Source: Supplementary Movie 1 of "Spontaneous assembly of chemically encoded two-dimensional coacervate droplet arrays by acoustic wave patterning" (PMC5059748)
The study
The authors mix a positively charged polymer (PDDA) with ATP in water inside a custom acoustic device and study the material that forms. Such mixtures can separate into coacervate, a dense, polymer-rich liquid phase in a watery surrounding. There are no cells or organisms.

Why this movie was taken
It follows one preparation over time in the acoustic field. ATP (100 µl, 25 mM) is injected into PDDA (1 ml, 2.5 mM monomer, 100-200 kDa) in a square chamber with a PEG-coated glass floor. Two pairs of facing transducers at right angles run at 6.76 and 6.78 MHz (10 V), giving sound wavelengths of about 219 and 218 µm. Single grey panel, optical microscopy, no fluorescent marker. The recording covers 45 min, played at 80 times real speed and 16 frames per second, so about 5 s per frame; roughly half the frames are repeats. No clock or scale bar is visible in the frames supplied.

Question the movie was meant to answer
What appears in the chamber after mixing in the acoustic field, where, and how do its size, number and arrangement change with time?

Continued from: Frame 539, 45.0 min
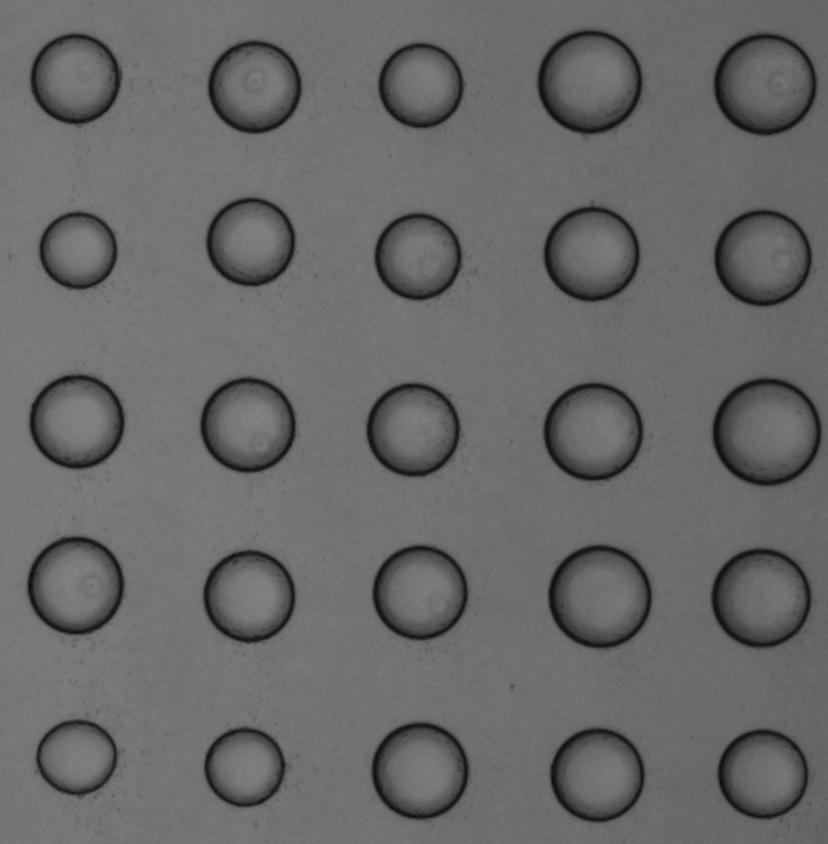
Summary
Positively charged PDDA and anionic ATP separated into liquid coacervate, which the acoustic field held as a droplet lattice. Nothing was resolved until 1.8 minutes, when clusters of small droplets appeared at every site within one roughly 5 s step, probably revealed by a focus change or recording gap rather than assembled then. The material then coarsened within each trap: satellites fused with a main droplet, and from about 12 minutes larger droplets also arrived, probably from above. Contact could last minutes, but merging took seconds. Suspended haze lay in bands along the columns until about 11 minutes, re-formed along the rows by about 13.5, and broke up after about 17.5.

Assuming 109 µm spacing, mean diameter rose from roughly 27 µm at 10 minutes to 41 µm at 18.7, 54 µm at 26 and 58 µm at 31.8, fastest at 19-22 minutes. Growth nearly stalled by 36.5 minutes and stayed flat to 45, probably because the suspended supply ran low. Main droplets never merged across traps, so uneven feeding left lasting size differences. Pressure-node trapping explains the lattice best, although floor adhesion probably helps hold the large droplets.

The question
Coacervate droplets appear at sites on a nearly square lattice, with small satellites around them at first. The 10.0-minute frame shows one main droplet at each of the 25 sites in view; that number and arrangement last to 45.0 minutes, while satellites decline. The 18.7- and 26.1-minute frames show uneven growth, and the final frame shows the plateau, at about 49-68 µm.

The movie clearly answers what appears, where, and how it changes in this field of view. It answers the cause only partly: without a scale bar or a sound-off control, absolute sizes and the acoustic origin rest on the expected wavelength. A companion movie of another coacervate supports that origin: its lattice of aggregates turns into lines and back as transducer pairs are switched. The earliest separation and trapping are unresolved.

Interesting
1. Droplets touch for very different times before fusing. The bottom-right pair, overlapping at 26.1 minutes, took about seven and a half minutes in all, while others were gone within one 5 s step. Film drainage or surface charge may set the delay. The delay is certain, its cause is not; side-view imaging and varying salt or PDDA:ATP ratio would test it.

2. Small droplets lose nothing visible to larger neighbours during the plateau, though volumes differ nearly threefold. Other ATP coacervates also resist ripening for at least an hour, which was attributed to electrostatic attraction and entropy within the coacervate (PMC8217494). PDDA may exchange too slowly; ATP may still exchange. I am confident over ten minutes only. Hours of recording, plus photobleaching of labelled PDDA and ATP, would test this.

3. The bottom-left droplet stays egg-shaped from 33.5 minutes, though another droplet nearly rounded within seconds after fusing. Local adhesion could pin it. Similar arrays stayed in place with the sound off because they adsorbed to PEG-coated glass (PMC6658542), so adhesion is probably part of what holds this one. Confidence is moderate; shifting the nodes or changing the coating would test it.

